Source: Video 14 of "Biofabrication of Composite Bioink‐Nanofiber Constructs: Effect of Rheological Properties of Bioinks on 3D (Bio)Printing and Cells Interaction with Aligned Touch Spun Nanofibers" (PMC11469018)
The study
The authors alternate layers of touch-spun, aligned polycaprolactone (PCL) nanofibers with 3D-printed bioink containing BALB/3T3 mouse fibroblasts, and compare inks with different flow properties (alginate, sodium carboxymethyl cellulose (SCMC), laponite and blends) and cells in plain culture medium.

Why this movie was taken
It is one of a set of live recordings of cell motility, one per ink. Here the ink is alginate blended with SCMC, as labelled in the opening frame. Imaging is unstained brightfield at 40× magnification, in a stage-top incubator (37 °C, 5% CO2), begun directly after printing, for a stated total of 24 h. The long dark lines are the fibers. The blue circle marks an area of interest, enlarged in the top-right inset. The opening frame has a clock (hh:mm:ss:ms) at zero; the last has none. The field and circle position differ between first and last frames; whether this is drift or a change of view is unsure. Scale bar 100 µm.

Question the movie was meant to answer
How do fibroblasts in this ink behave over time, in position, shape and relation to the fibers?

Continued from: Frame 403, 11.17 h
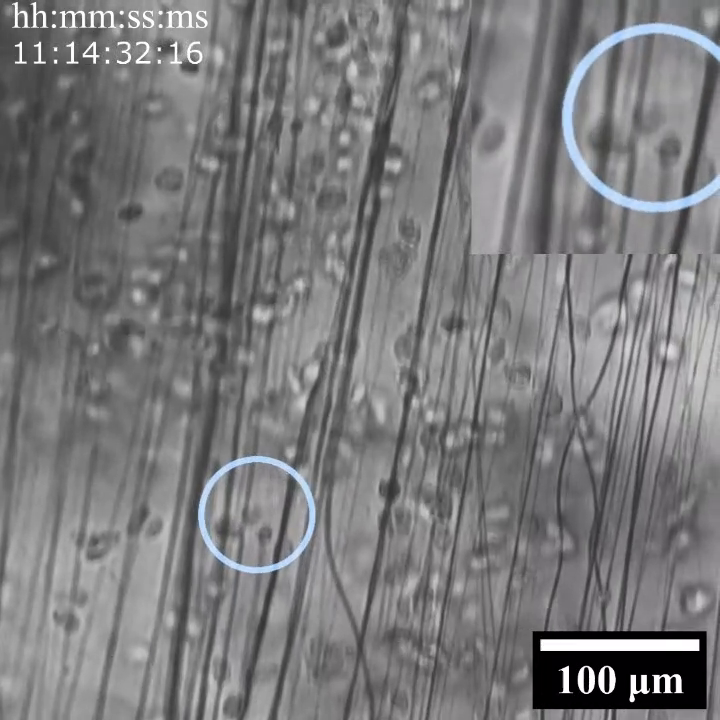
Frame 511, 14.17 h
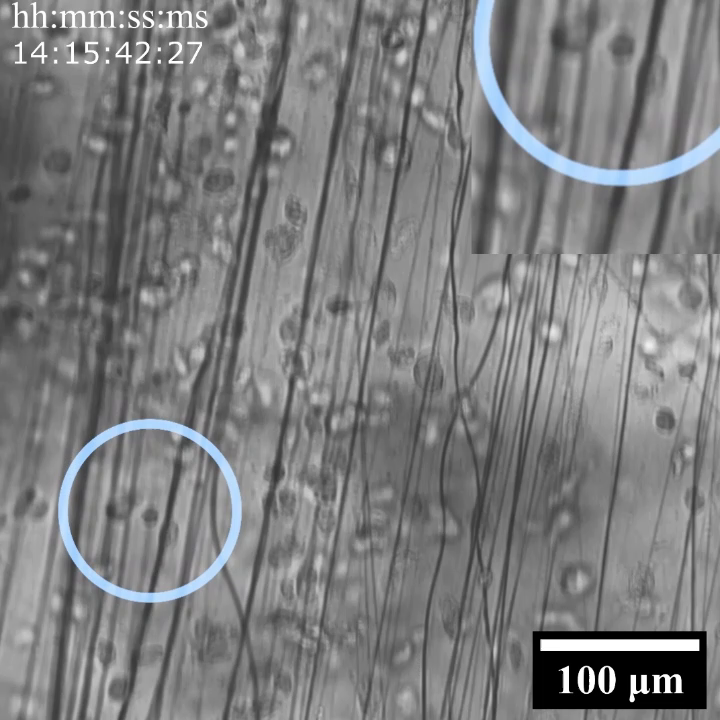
The fibroblasts are now travelling with the fibers as almost one body, with little of the earlier shear. Over three hours, bright and dark cells, the circled group and recognisable fiber crossings all move about 70-76 µm along nearly the same heading. The pace is uneven, easing until about 12.67 h and then quickening before it slows again. The whole construct may be sliding after its lurch, or the stage may be drifting; shared motion alone cannot separate them. Either way, slip between ink and PCL has fallen to a few micrometres, suggesting the layers have become better coupled, perhaps through stiffening or settling of the ink.

With that motion set aside, a few fibroblasts are seen to be active although they stay compact. A bright cell straddling a wavy fiber keeps shifting its two lobes along it, and a round cell near the crossing wavy fibers becomes lobed and darker from about 13.3 h. Adjacent fibers and cells stay unchanged, so a general focus shift does not explain these shapes; cortical contraction and blebbing probably do. The wavy fibers keep their bends, so nothing visibly pulls them taut. Two circled cells draw roughly 5 µm closer, too little to show migration. A lens-shaped cell beside a fiber has emerged from behind the inset, so its shape has no traceable history. Ghostly, crinkled outlines elsewhere could be damaged cells.

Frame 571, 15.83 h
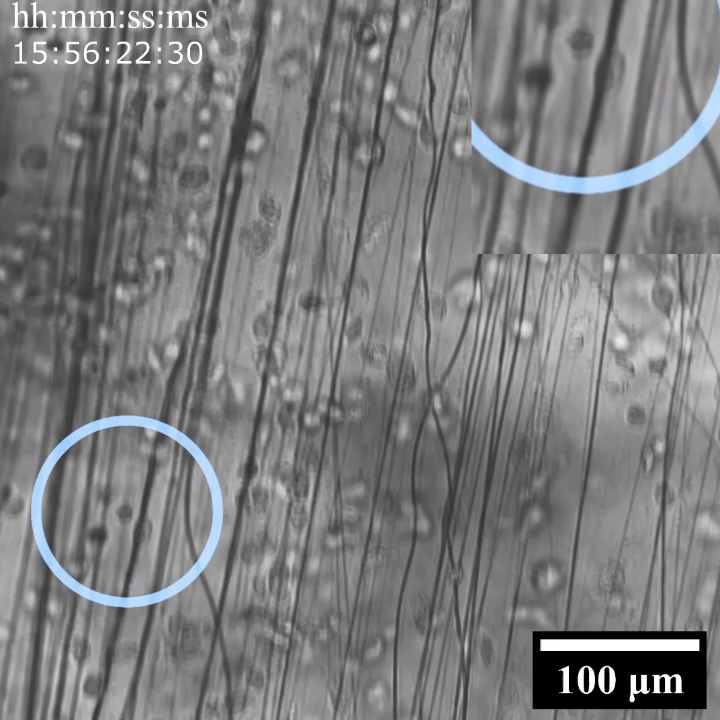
One circled fibroblast has moved itself along the fibers. Its dark body changes shape beside a round neighbour from about 14.3 h, draws out into a thin, beaded form parallel to the fibers at 14.72-14.78 h, and by 14.83 h has gathered again into a compact body about 17 µm farther along them. The intermediate shapes link the old and new positions, and the round neighbour and nearby fibers stay sharp and in place, so neither refocusing nor slip of the whole ink explains it. Stretching, passing its contents forward and rounding up within about ten minutes is faster than fibroblast crawling usually is. It resembles bleb-like or contraction-driven movement, probably in a narrow gap beside the fiber. The direction is the first hint of guidance by PCL here, although the cell could be adhering to the fiber or only squeezing along it. It then holds its new place and rounds up, with a dark stem that may be the fiber beneath it.

The rest of the construct drifts as one body, about 15-18 µm in 1.7 h, roughly 10 µm per hour against about 24 before, with almost no ink shear. Within it, the cell straddling the wavy fiber and the lobed cell near the fiber crossing also keep reshaping. Other traceable cells stay rounded or lens-shaped, and none shows lasting spreading.

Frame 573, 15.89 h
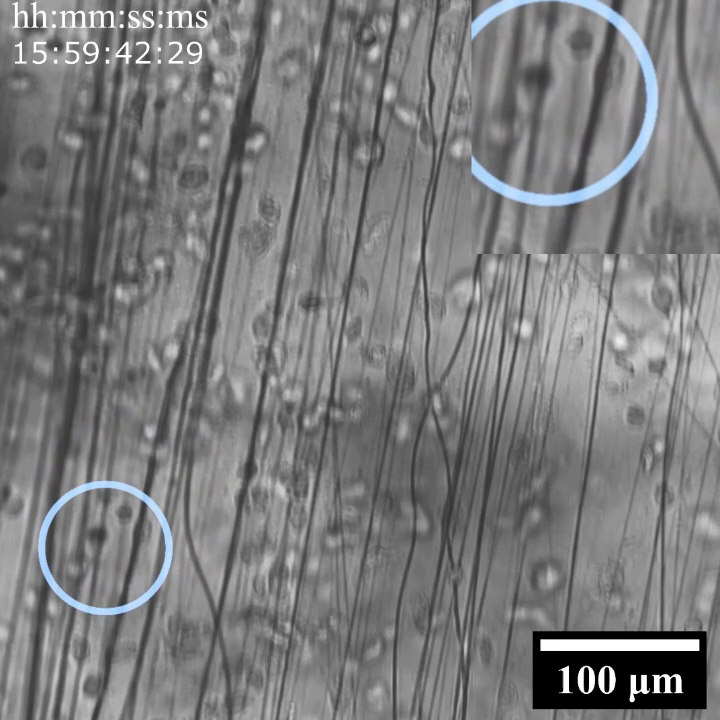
The fibroblasts and fibers have not visibly changed over these three minutes. Cells and fiber crossings keep their places to within about a micrometre. At the recent drift of roughly 10 µm per hour only about half a micrometre is expected, so the stillness does not show that the drift has stopped. It does rule out another lurch of the fiber layer.

The dark body that advanced along the fiber an hour earlier stays about 22 µm from its round neighbour and remains compact, apparently in a resting phase after its rapid step. Three minutes is too short to exclude slow movement. The circle has been redrawn around a smaller area, centring on this pair and a fainter, paler body farther along the fibers. That body was already there, so several cells probably lie along this line at different depths.

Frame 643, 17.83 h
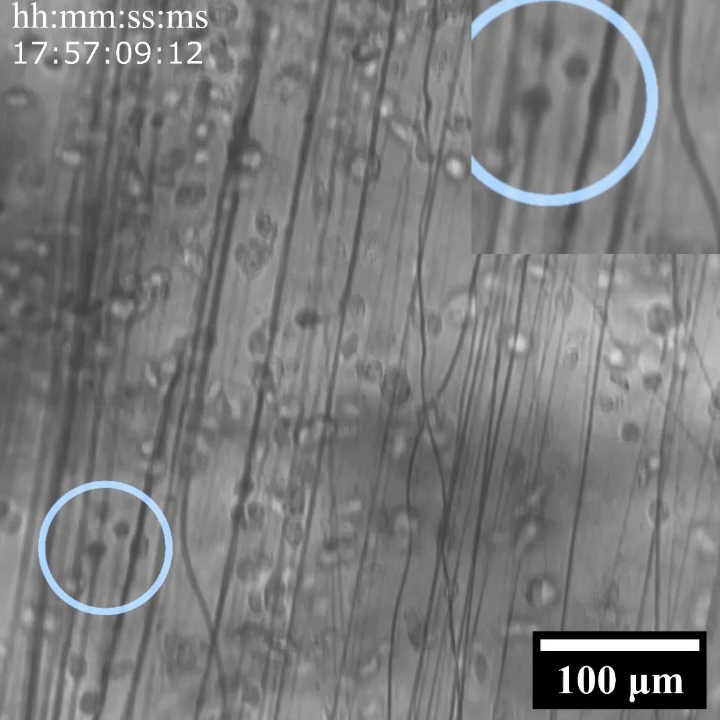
The circled fibroblast rests while several of its neighbours remain active. The dark body stays about 20 µm from its round neighbour and both are compact, so its earlier step along the fibers has not continued. Elsewhere, a cell straddling a wavy fiber repeatedly redistributes its lobes, a pair near mid-field passes through crescent and split outlines, and a large dark cell near the far edge, first tapered where it meets the fibers, rounds up and darkens from about 17.3 h. The fibers beside them keep their shape, so these changes belong to the cells. They show living, contractile cells that have not spread, which argues against general death as the reason for rounding.

Cells and fibers still share a slow drift, about 7 µm across the fibers by 17.5 h, or 4-5 µm per hour. Between 17.50 and 17.83 h they then step together by about 10 µm, roughly along the fibers. Contrast and focus change near the end of this step, so movement of the stage or whole construct is likelier than ink flow.

A third body becomes clearer against the adjacent thick fiber. A faint, granular outline was already there, so refocusing probably reveals it. It does not visibly lengthen along the PCL.

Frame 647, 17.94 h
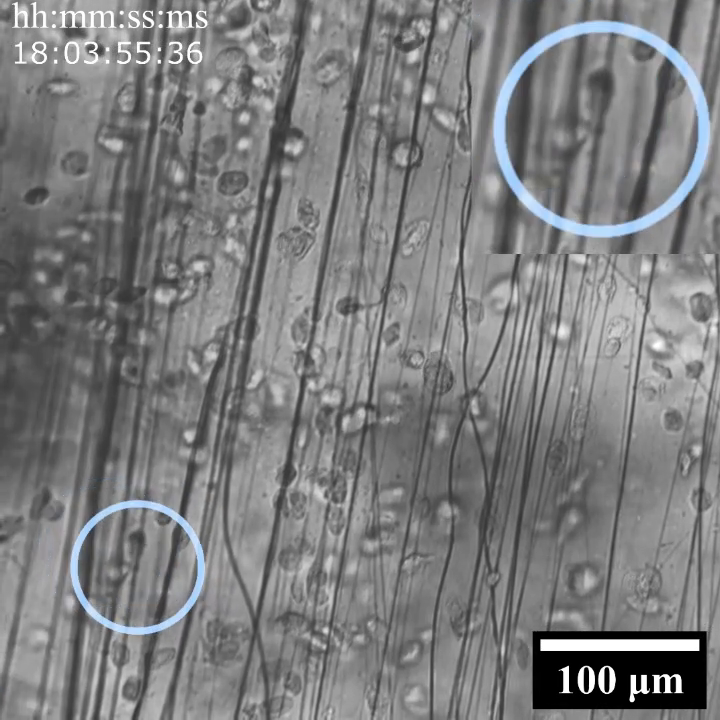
The construct has shifted as one piece, and the clearer focus now shows one fibroblast that may have a thin protrusion. Between 17:57 and 18:00 on the clock, cells, fiber crossings and wavy fibers all move about 27 µm, mostly across the fibers, then hold to within about a micrometre until 18:04. Equal travel at every depth, with a simultaneous focus change, points to the stage or whole construct moving, not crawling or ink shear.

Near the middle of the field, a dark cell carries a process roughly 15 µm long that crosses the fibers toward a paler neighbour. It appears with the refocusing, so it was probably revealed rather than newly grown. It could be an actin-based protrusion or a stray thin fiber. Blur could therefore have hidden other thin processes earlier.

The circled dark body stays about 20 µm from its round neighbour. Its apparent tail coincides with an underlying fiber, so it does not establish spreading or guidance.

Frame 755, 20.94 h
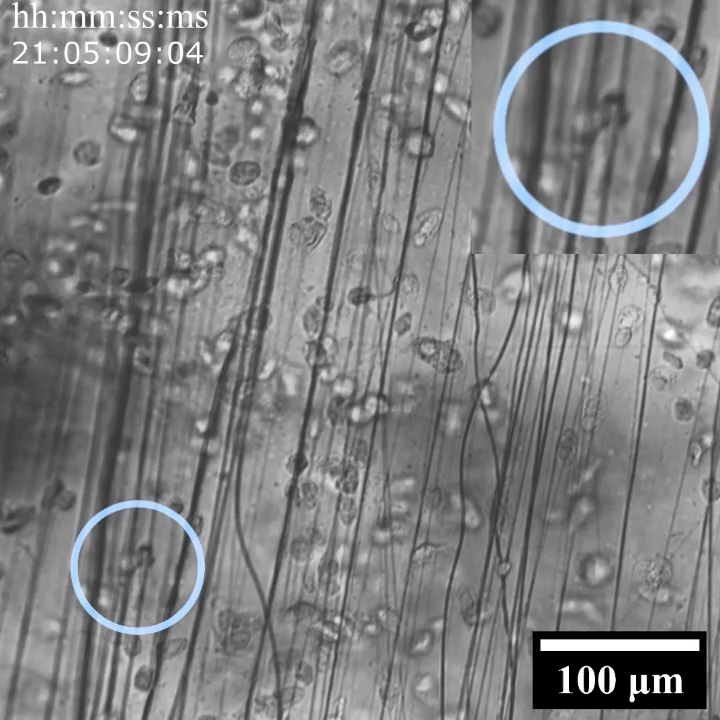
The circled fibroblast is moving actively again. After resting, its dark body slides about 16-18 µm back along the fibers between 19.28 and 19.50 h, passing through each position in between, and stops beside its round, pale neighbour. At once it sends a thin, beaded process roughly 35-40 µm farther along the fiber, fully out at about 19.6 h and withdrawn by 20.0 h, leaving a lobed, hooked body. The neighbouring fibers and cells stay sharp and still, so focus and ink slip do not explain it. Speeds approaching a micrometre per minute, with rapid rounding and no spread base, suggest contraction-driven, weakly adherent movement guided by the fiber or by a gap beside it. In other work, cells enter alginate without integrin adhesion, depending on ROCK and myosin II (PMC4195729).

It is not alone. A round cell at the far edge deforms near 19.0 h and shifts roughly 17 µm along the fibers by about 19.5 h, then turns back and by 20.94 h is angular and partly out of view. About ten cells in all reshape in place, including one beside a thick fiber whose lobes rearrange within tens of minutes. Most stay rounded and still, and the construct as a whole moves only 9-10 µm.

The dark cell near mid-field keeps its thin process unchanged, still either a stable protrusion or a stray fiber. Near the crossing wavy fibers, two previously distinct cells now touch or overlap, with a shared outline about 30 µm long; contact cannot be distinguished from projection.

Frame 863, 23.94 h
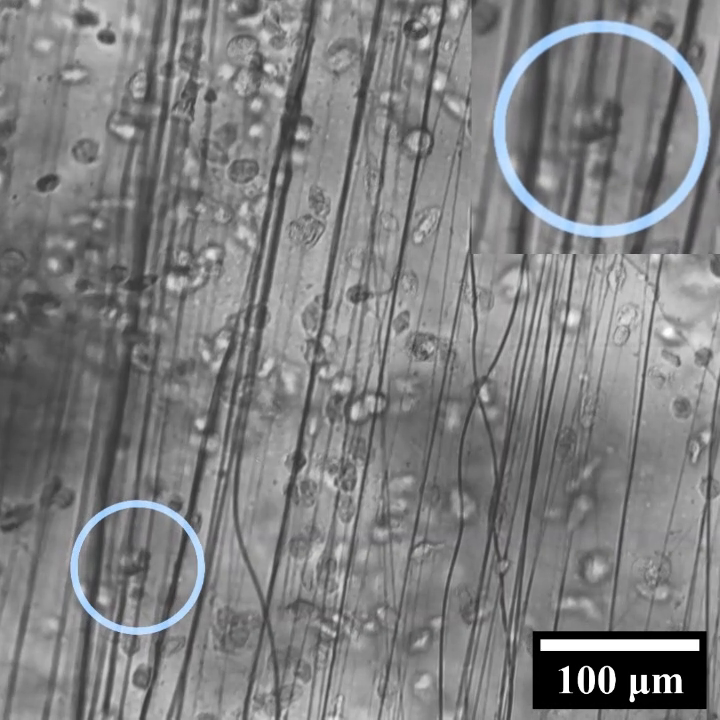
The circled fibroblast keeps probing along the fiber without going anywhere. Twice it extends a thin, beaded process 25-40 µm from its body beside the pale neighbour: once growing from about 21.1 h, fully out near 21.6 h and withdrawn by about 22.3 h, and again from about 23.3 h. Each time the far end swells into a rounded or curled knob before being drawn back; the second knob is still retracting at the end. Together with the process at 19.6 h this makes three cycles about two hours apart. The process follows the fiber, so PCL guides it mechanically or through weak adhesion, but the body is never pulled forward, implying that the grip fails. A fluctuating cortex squeezing out and retracting membrane would also fit.

The edge cell travels farther: it moves a further 25-30 µm or so along the fibers by about 22.8 h, partly outside the field, while the surroundings shift only 1-2 µm. That is the clearest sustained translocation, at roughly 10-15 µm per hour. Several other cells go on changing lobes in place.

Of the paired cells near the crossing fibers, one fades after 21.44 h while the other darkens and becomes granular and ragged; nearby cells stay sharp, so local damage, vigorous blebbing or a depth change is likelier than general refocusing. The mid-field thin process is unchanged, making a stray fiber more plausible. Most visible cells remain rounded and unaligned, consistent with alginate-SCMC confining them and offering little adhesion.

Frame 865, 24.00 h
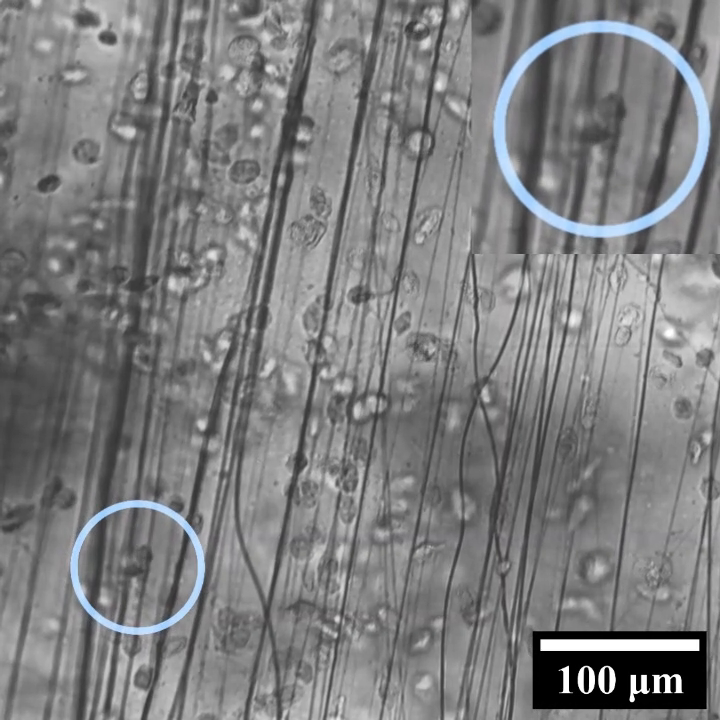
The circled fibroblast completes the withdrawal of its latest process. Within about two minutes the dark knob that lay along the fiber, roughly 15 µm from the body, fades as the process retracts, and the hooked body beside the paler neighbour fills out into a rounded lobe roughly 8-10 µm wide. Returned membrane and cytoplasm would account for the filling, and cortical contraction works on this timescale without needing adhesion. Other cells and the fibers shift together by only about 1 µm, with slight changes in crispness, so focus contributes little. Because the outline can change this fast, shapes half an hour apart cannot be read as steady protrusion growth.

The mid-field process is unchanged. Over 24 h, transport in this field is mostly passive, with the ink and construct carrying the cells, but a minority of fibroblasts are plainly alive: two change position and several reshape. None spreads or stays aligned along PCL. Poor adhesion and confinement therefore explain the rounding of these cells better than death does, while the viability of the still cells cannot be judged in brightfield.

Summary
Fibroblasts need integrin-binding proteins to spread. Alginate and SCMC offer none natively, while PCL can adsorb them from serum. Just after printing, nearly all cells were round or oval. Over the first 7 h the ink crept past the fibers, unevenly with place and probably depth, and carried the cells; its slip slowed from tens of micrometres per hour to about 3-4. At about 9.4-10.8 h the construct lurched: fibers bunched and respaced while cells were displaced by about 100 µm, probably through catching and slipping of a slack fiber layer. Cells and fibers then travelled almost as one body, slowing to 4-5 µm per hour by 17.5 h, with later joint steps probably from stage or construct movement. On this steadier footing a minority of cells proved active. One circled cell stretched and moved about 17 µm along the fibers within minutes near 14.75 h, slid back near 19.4 h, then extended and withdrew 25-40 µm beaded processes along the fiber three times. A cell at the field's edge moved tens of micrometres, and several others kept changing lobes. None spread or stayed elongated. The ink probably confined the cells and denied them firm adhesion.

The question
The movie answers this partly. In position, the fibroblasts mostly moved with ink or construct; at least two moved by themselves after 14 h. In shape, most stayed rounded or lens-shaped throughout, but about ten of those visible after 18 h reshaped repeatedly while neighbouring fibers and cells stayed unchanged. In relation to fibers, many overlapped or lay beside PCL; one cell's movements and processes ran along a fiber, yet contact could not be separated from projection or from squeezing along a gap. Whether cells were this active in the first 9 h is unsure, because flow, a shadow and repeated focus shifts could hide it, and the circled cell's identity is uncertain through the shadow. Viability of the still cells and adhesion remain unresolved. Single fields of two related inks, compared at 18-23 h, hint at an ink effect: in plain alginate most cells were round yet actively reshaping, while with laponite added little cell activity was evident.

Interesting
1. The circled cell's fast steps and repeated process cycles, about two hours apart, look like amoeboid, bleb-like movement steered by a fiber. I am fairly confident of the motion, less so of the mechanism. In other work, HEK 293 and U87 cells entered alginate independently of integrins but depended on ROCK and myosin II (PMC4195729). Confocal imaging of membrane and actin, with blebbistatin, Y-27632 and integrin-blocking peptide, would test this.

2. Some cells look granular or crinkled, and one near the crossing fibers became dark and ragged after 21.4 h. This could be membrane damage or vigorous blebbing, but similar cells were present at the start and focus varies. Confidence is low. Live/dead dyes with z-stacks over time would show whether still cells are dead and active ones alive.

3. Cells experienced hours of shear and then a lurch, and their activity was clearest only once the construct moved as one body. I am fairly confident of relative ink-fiber motion, but its effect on cells is a guess: it might repeatedly break nascent adhesions. Beads in the ink, labelled fibers and a paxillin reporter, with and without stronger crosslinking or RGD peptide, would separate mechanical disruption from missing ligand.

